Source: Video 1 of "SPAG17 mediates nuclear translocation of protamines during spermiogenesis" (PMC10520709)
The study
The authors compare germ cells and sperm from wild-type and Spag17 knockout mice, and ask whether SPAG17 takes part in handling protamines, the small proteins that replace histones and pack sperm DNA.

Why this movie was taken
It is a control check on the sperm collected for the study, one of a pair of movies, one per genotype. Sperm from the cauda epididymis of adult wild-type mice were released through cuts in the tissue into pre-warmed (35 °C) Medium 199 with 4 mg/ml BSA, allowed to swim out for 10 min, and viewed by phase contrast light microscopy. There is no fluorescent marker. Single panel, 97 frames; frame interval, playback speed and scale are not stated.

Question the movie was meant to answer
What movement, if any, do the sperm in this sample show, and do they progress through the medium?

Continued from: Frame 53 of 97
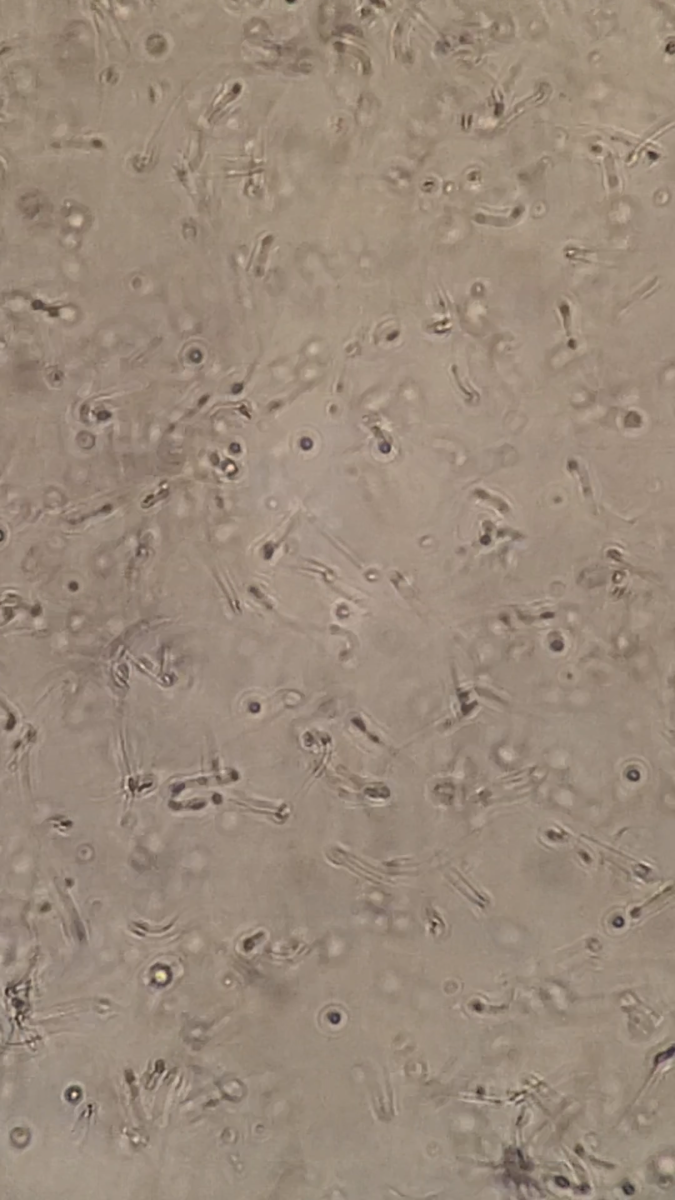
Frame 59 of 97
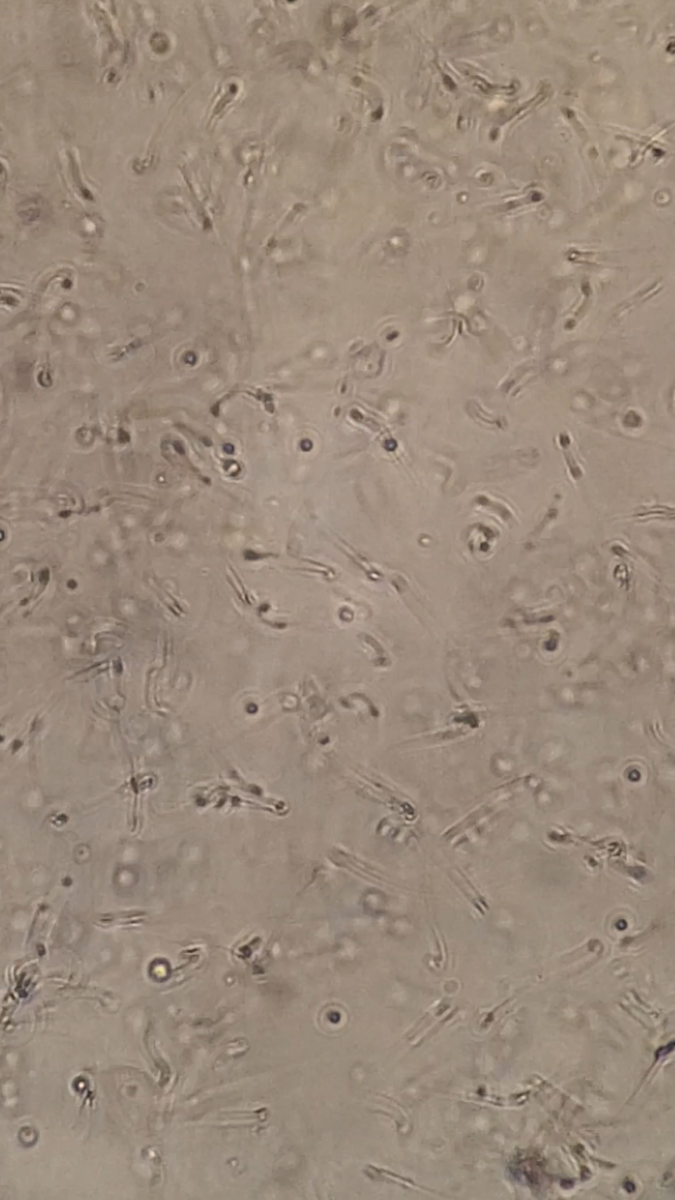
Flagellar beating continues, but most sperm still spend it on turning. The dark-headed sperm near the still, doubled-outline cells barely shifts through the first steps, then swings to steep and back to horizontal, gaining only about one head length. Its axoneme is clearly active, so the small gain probably reflects large yaw and turning, though a weak attachment cannot be excluded.

Just below the nearest still cell, a sperm folds into a hook, almost vanishes, then reopens as a shallow curve against that cell's end. Contact may be what keeps it there, though overlap could look similar. The hairpin group beside the inert sperm collapses into a tight bundle without dispersing, which fits motile cells caught on an anchored one.

Right of centre, a steeply oriented sperm appears to move head-first by one to two head lengths, mostly late, while a nearby round body holds position. Progression therefore persists in some cells, alongside many pivoting and inactive ones.

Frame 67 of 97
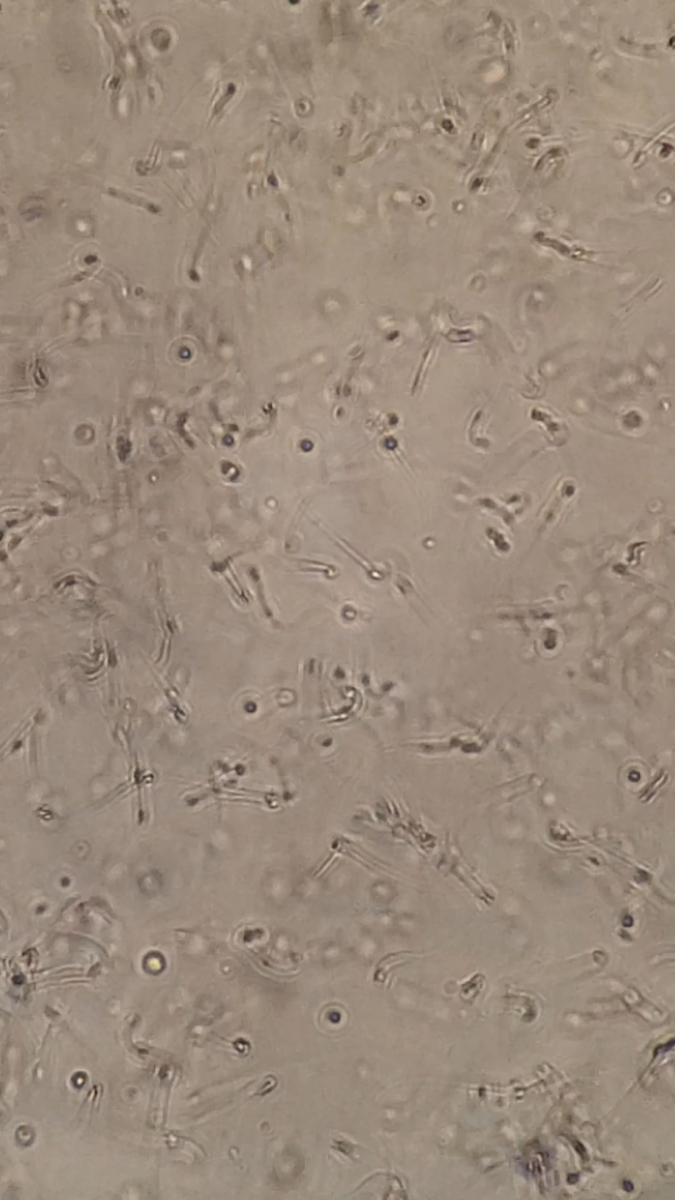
Flagellar thrust carries the dark-headed sperm head-first up to and over the far end of the nearest still, doubled-outline sperm. It gains nearly two head lengths, running level for most steps with its tail straight behind, and in the last step its head swings down across the still cell's outline while its tail still trails. The still cell does not shift, so drift cannot explain the gain and nothing shows a collision; the swimmer may be crossing at another depth.

The sperm beside the still cell goes through hook, fold, level and steep postures without leaving, strengthening the case for a hold there. To the left, a sperm with a doubled outline swings from diagonal to steep with little gain, so doubled outlines do not by themselves mark inactive cells.

Higher up, another dark-headed sperm advances by more than two head lengths with its head yawing. Below centre, a compact group fans into a row of angled bodies beside an almost stationary sperm. Active axonemes are probably pushing against neighbours there; progression remains limited to some cells.

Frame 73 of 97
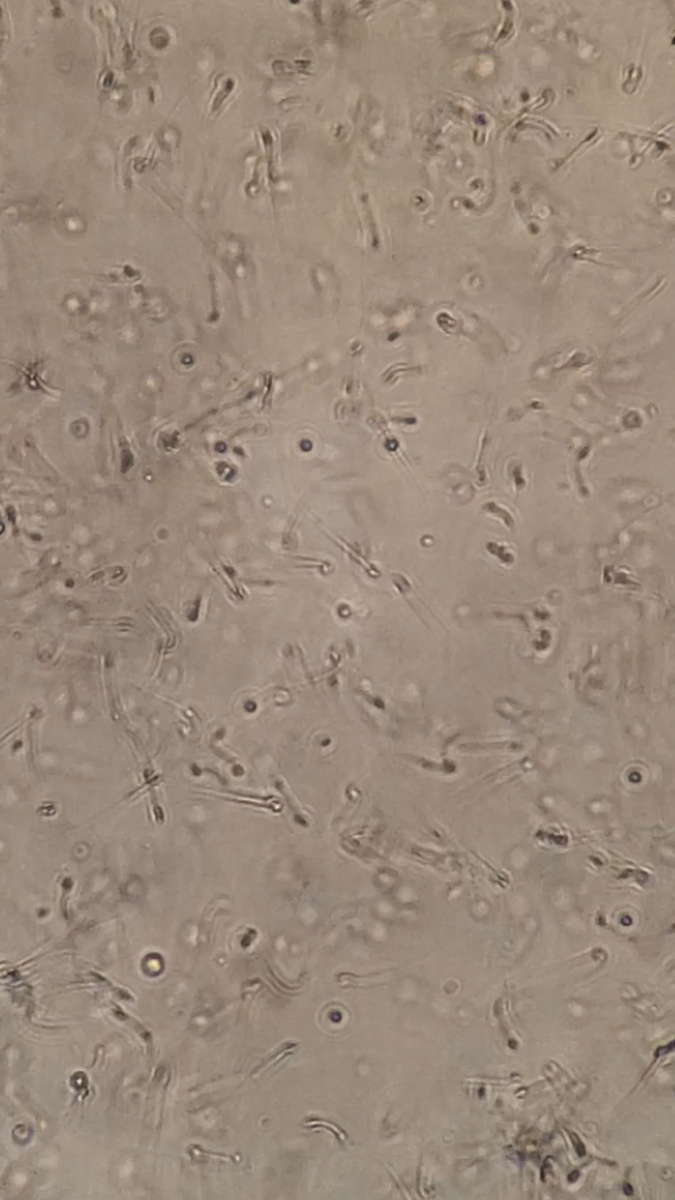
Propagating flagellar bends are moving several free sperm through the upper half of this sample. The dark-headed sperm that had reached the still, doubled-outline cell is not stopped by it. It crosses that outline, swings from level to steep and runs down the far side by nearly three head lengths, without shifting the still cell, so it probably passes at a different depth.

Higher, above and left of centre, the other dark-headed sperm gains two to three head lengths with its tail trailing. Its head swings from side to side at first, then runs straighter in the last steps, while nearby round bodies barely shift. Farther up, what looks like a single sperm goes from a curve to straight, through an S and a hook, then straight again, ending beyond where it started. Its advance is uneven, stalling in the hooked posture and resuming as it straightens. The S shape suggests opposite bends along one flagellum, as expected when dynein activity alternates between sides of the axoneme.

Between them and the right margin, another body repeatedly shortens, curves and reopens with little gain, so it is probably tilting or held.

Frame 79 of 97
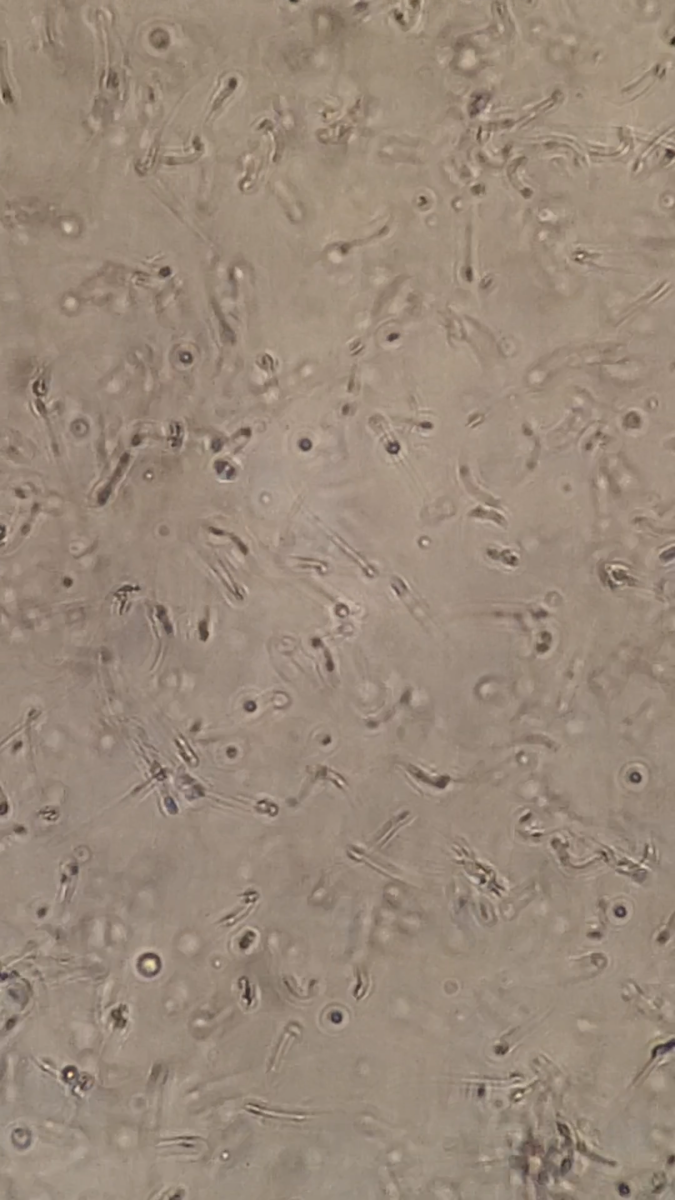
Flagellar beating still gives modest progress in a few free sperm, with pauses along the way. Left of centre, a thick dark-headed sperm gains about two head lengths, mostly in the first and last steps. In between, it stalls and its body shortens, so it may be tilting through focus; a nearby round body stays put. Farther down, the sperm that crossed the still cell now yaws from side to side while gaining only about one head length. The dark-headed sperm I followed above and left of centre also gains about one, then blurs, probably tilting or moving out of focus.

Near the left margin, a star-shaped cluster shows thrust without travel: a body reaches sideways from it, then points steeply down, while its base barely shifts. That fits a cell pivoting on an attachment. A strand of aligned sperm breaks up within about two steps, so its cells were probably only loosely associated or overlapping. Still, doubled-outline sperm remain inactive beside these beating cells.

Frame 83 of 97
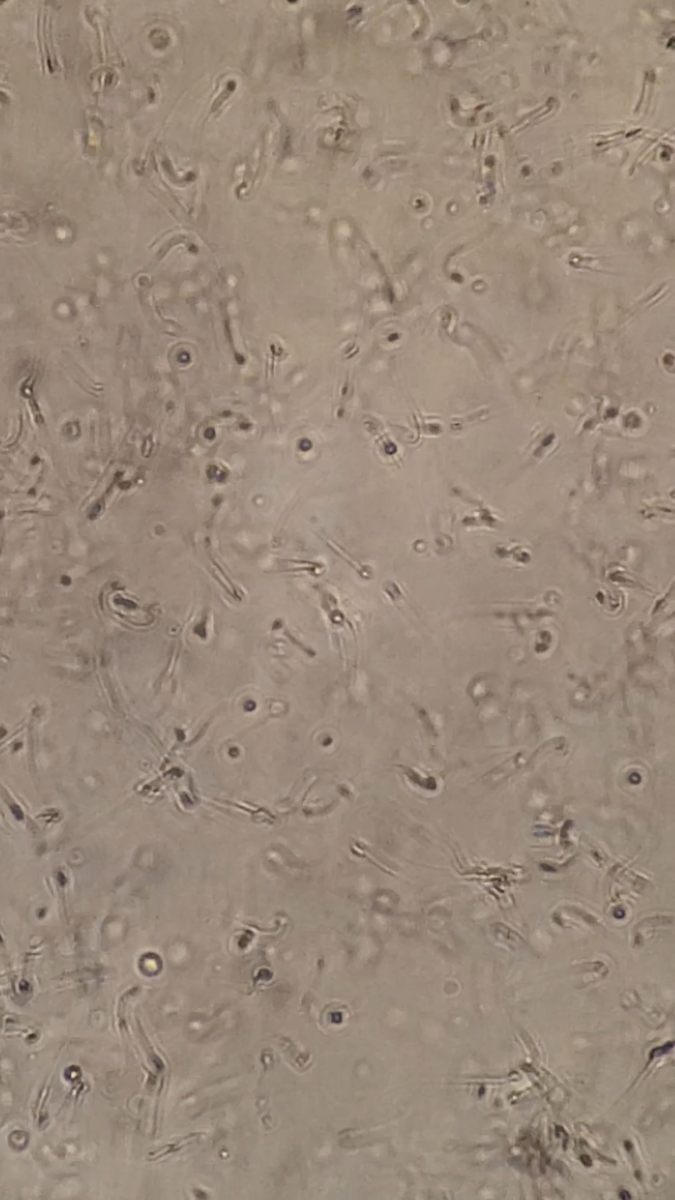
Flagellar bending continues, but along the left side it turns cells more than it carries them. Lower left of centre, a compact sperm extends nearly straight, then curls until its flagellum seems to loop round the dark front end, which finishes about where it began. If this is one cell, it is probably held or in a tight one-sided bend; overlapping cells could look alike. The thick dark-headed sperm I followed earlier stays shortened for most of the interval and edges forward only as it reopens, again consistent with tilting through focus. The sperm that crossed the still cell stalls almost completely. Beside two stationary round bodies, another swings through hook and arch.

Above those bodies, the steep dark-headed sperm that had blurred comes back into focus and progresses: it moves head-first by one to two head lengths, in unequal steps, its tail trailing, while a nearby round body holds position.

A wavy strand at lower right breaks into smaller groups, so it too was only loosely associated. The doubled-outline sperm near centre remain inactive.

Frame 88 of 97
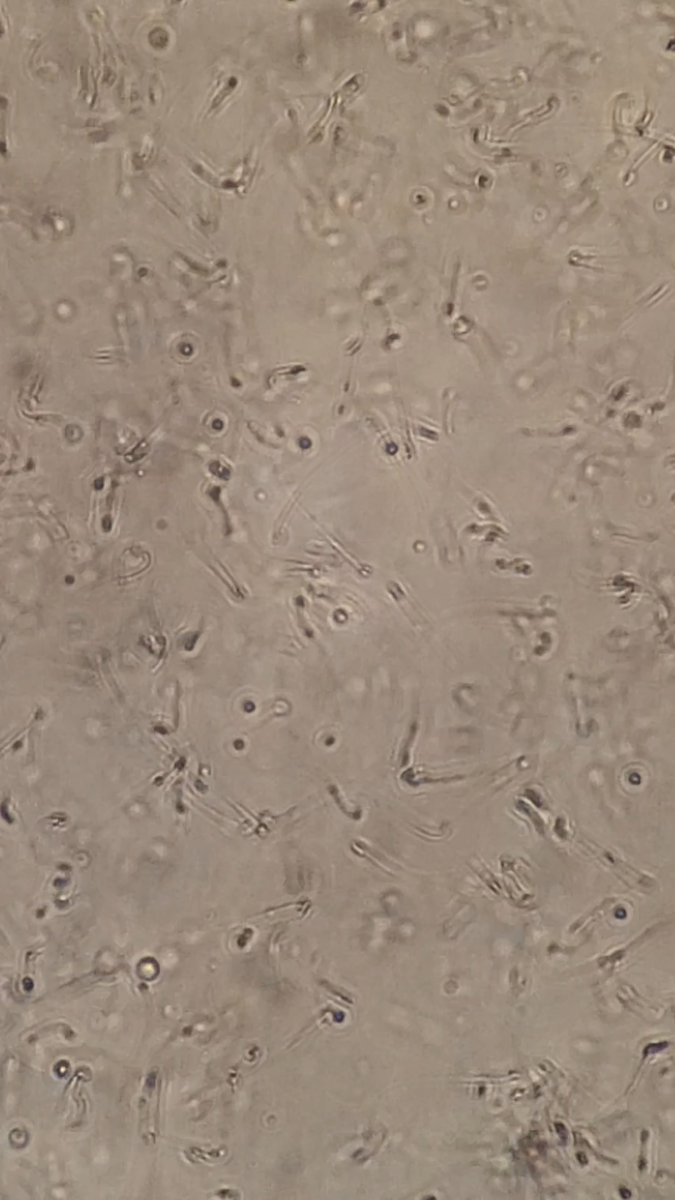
Flagellar beating still propels some free sperm. The steep, dark-headed cell I followed above the two round bodies gains one to two more head lengths, mostly in the later steps. Its tail arches sideways and then trails, while the round bodies barely shift, so the gain comes from its own thrust. Below and to the left, the front member of a close group shifts back and forth as its neighbours cross it and ends less than about one head length ahead, so progress there is doubtful.

The cell that had looped round its own front end uncurls and extends, then returns as a faint loop out of focus. The tight bend is therefore reversible and not a fixed coil, if this is one cell. Under the paired round bodies, a sperm swings and shortens with its upper end against them, probably held there.

Below centre, a second sperm comes into focus and swings to a steep angle against a level one, through contact or overlap. The doubled-outline sperm remain inactive.

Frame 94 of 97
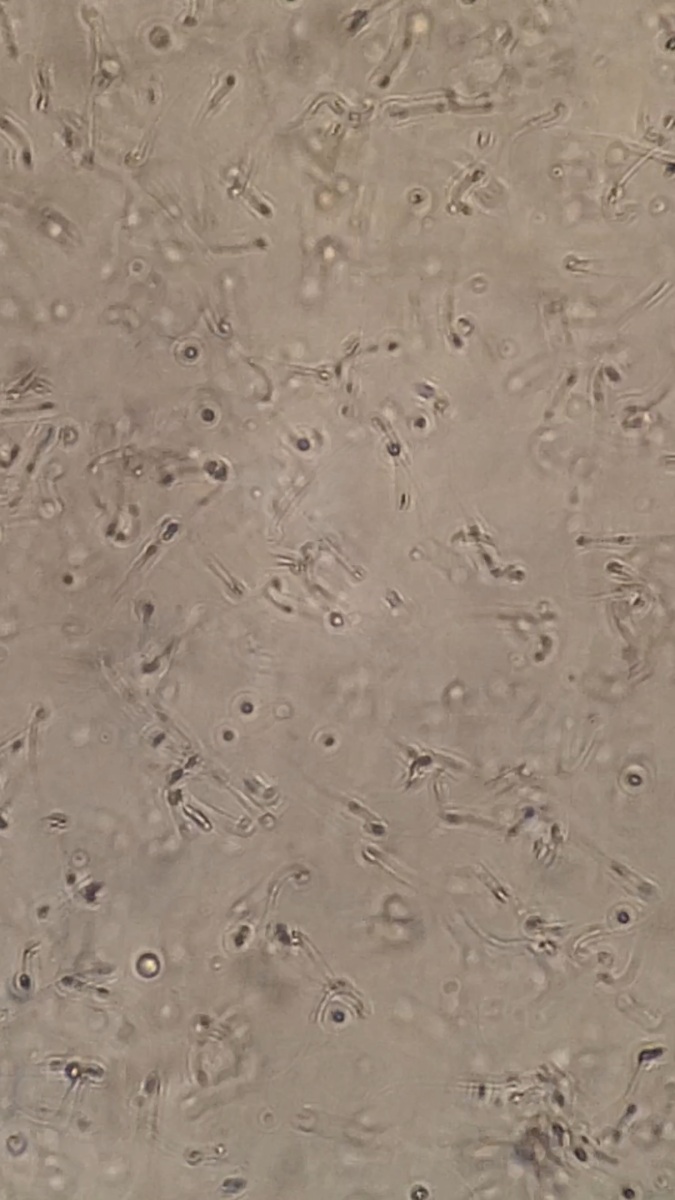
Flagellar beating continues to the end of this sampling, with the same mix of progress, pivoting and inactivity. The steep, dark-headed sperm I followed above the two round bodies hardly advances at first, then shifts sideways and forward by about two head lengths before its body curves and fades from focus. It has therefore turned off its earlier course. Nearer the left, the sperm that had crossed the still cell resumes after its stall, gaining two to three head lengths head-first past other beating cells.

The sperm under those round bodies swings from pointing down to pointing sideways, through a hook and a shortened posture, while one end stays against them. That strengthens the case for a hold there. The cell that had looped round its front end closes into another loop, then opens into an almost straight body with its dark end leading, so its axoneme probably still makes and releases strong bends, if this is one cell.

Below centre, the level and steep sperm close into a compact cluster without clearly separating, while a neighbour gains one to two head lengths. The doubled-outline sperm near centre remain inactive.

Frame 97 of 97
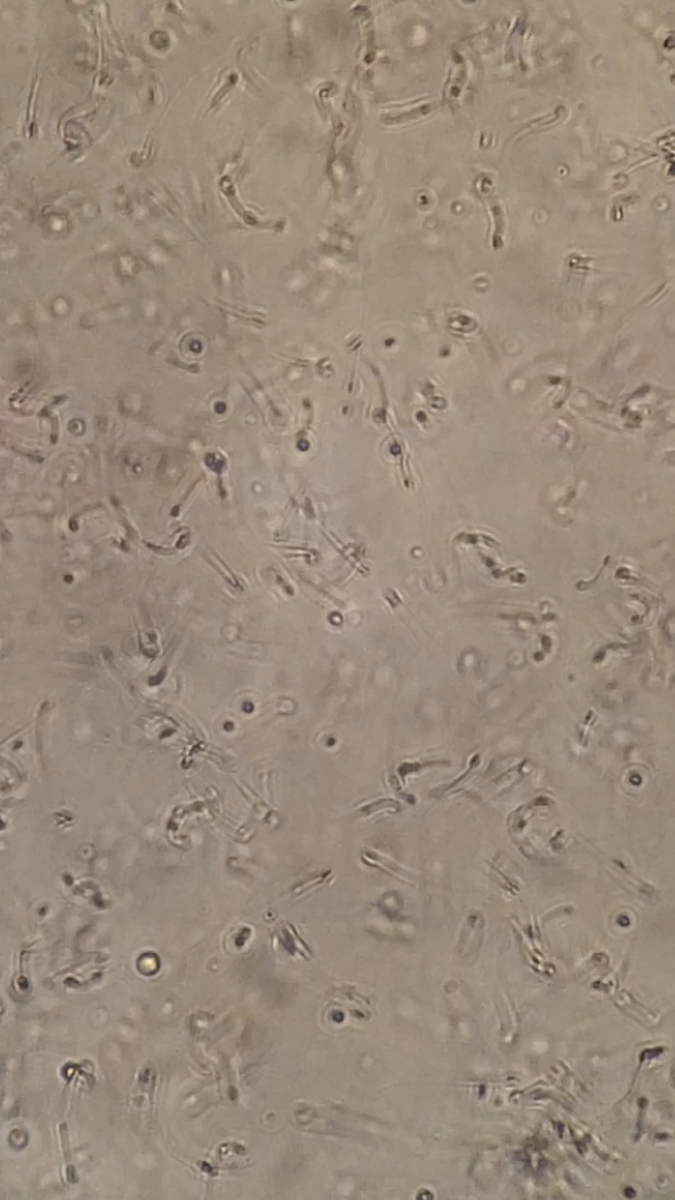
The sperm are still beating as the movie ends, but the clearest movement in these last steps is turning. Around the dark, irregular body left of centre, sperm swing from lying beside it to two bodies splayed below it while it holds position, so they are probably stuck to it. Above and to its right, the dark-headed sperm I have been following opens from a curve to a straight line, then blurs, gaining about one head length at most, consistent with bending and tilting through focus. Below centre, the compact cluster opens again into a level and a steep body, so that contact was not lasting.

The doubled-outline sperm near centre remain inactive. Across the movie, then, many sperm have working axonemes and some keep swimming forward past stationary round bodies, with stalls, while others pivot or never move. That fits motile wild-type sperm, but gives no speed or motile fraction, and cannot identify genotype or show how protamines are handled.

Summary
These cauda epididymal sperm swim when axonemal dynein slides microtubule doublets and bends the flagellum. In general, release into bicarbonate- and calcium-containing medium promotes beating through soluble adenylyl cyclase and PKA. Times are frame numbers, because the interval is unknown.

Frame 1 shows dispersed and clustered cells but cannot establish movement. By frame 7 many sperm bend and change place while free round bodies barely shift. From there one dark-headed sperm can be followed almost to the end: it leaves a cluster by frame 14, stalls with its head yawing (20–27), swims on with a zigzag and slow turn, crosses a still cell (67–73), stalls again (79–83) and resumes (88–94). Two others progress for long stretches (14–48 and 59–97). Elsewhere cells turn in place, probably against attachments, clusters splay and regather throughout, and some doubled-outline sperm near centre stay still to frame 97. The population stays mixed, with progressive, pivoting and inactive cells and no clear trend.

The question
The movie partly answers the question. Many sperm move actively and some progress through the medium. The best evidence is the three long tracks: the first sperm ends roughly eighteen head lengths from its start (frames 7–97), the others about eight to ten or more, while most round bodies stay within about one head length, which argues against drift. Progress is indirect: the first sperm's head travels more than twice its net distance because it yaws, turns and stalls. Other sperm pivot or tumble with little gain, and some never move. In the paired movie, filed as knockout, a sperm keeps a rigid posture and drifts the same distance as a round body beside it; Spag17 knockout cauda sperm are reported immotile in other work [PMC5979577].

The movie cannot give speed, beat frequency or the motile and progressive fractions, because scale and timing are missing and cells leave focus. Motility fits the presumed wild-type sample but cannot confirm genotype or report on protamines.

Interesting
1. Some doubled-outline sperm near centre stay inactive beside active neighbours. They could be dead, stuck or viable but not activated. Their inactivity is fairly certain, its cause is not. Elsewhere about 7% of mouse epididymal sperm stuck to glass despite BSA, by heads or cytoplasmic droplets [PMC4440731]. Viability dyes with a permeable cAMP analogue would separate these states; comparing coated and uncoated slides would test sticking.

2. Sperm pivot around round bodies, inert sperm and clusters (frames 27, 53, 88–97). Adhesion or entanglement may convert thrust into turning and make progression look poorer than the axonemes allow, but an apparently free swimmer also stalled twice, so a hold is not needed for every stall. I am moderately sure of the pivoting, less sure of a physical hold. Greater dilution, washing and high-speed imaging of attachment sites would test this.

3. Some cells form tight loops that reopen, and one probable single sperm stalled while hooked, then advanced as it straightened (frames 67–73, 83–94). Asymmetric, possibly calcium-dependent bending could explain this, but confidence is low because overlap and tilting look similar. High-speed three-dimensional tracking of isolated sperm, with calcium imaging and CatSper inhibition, would test it.

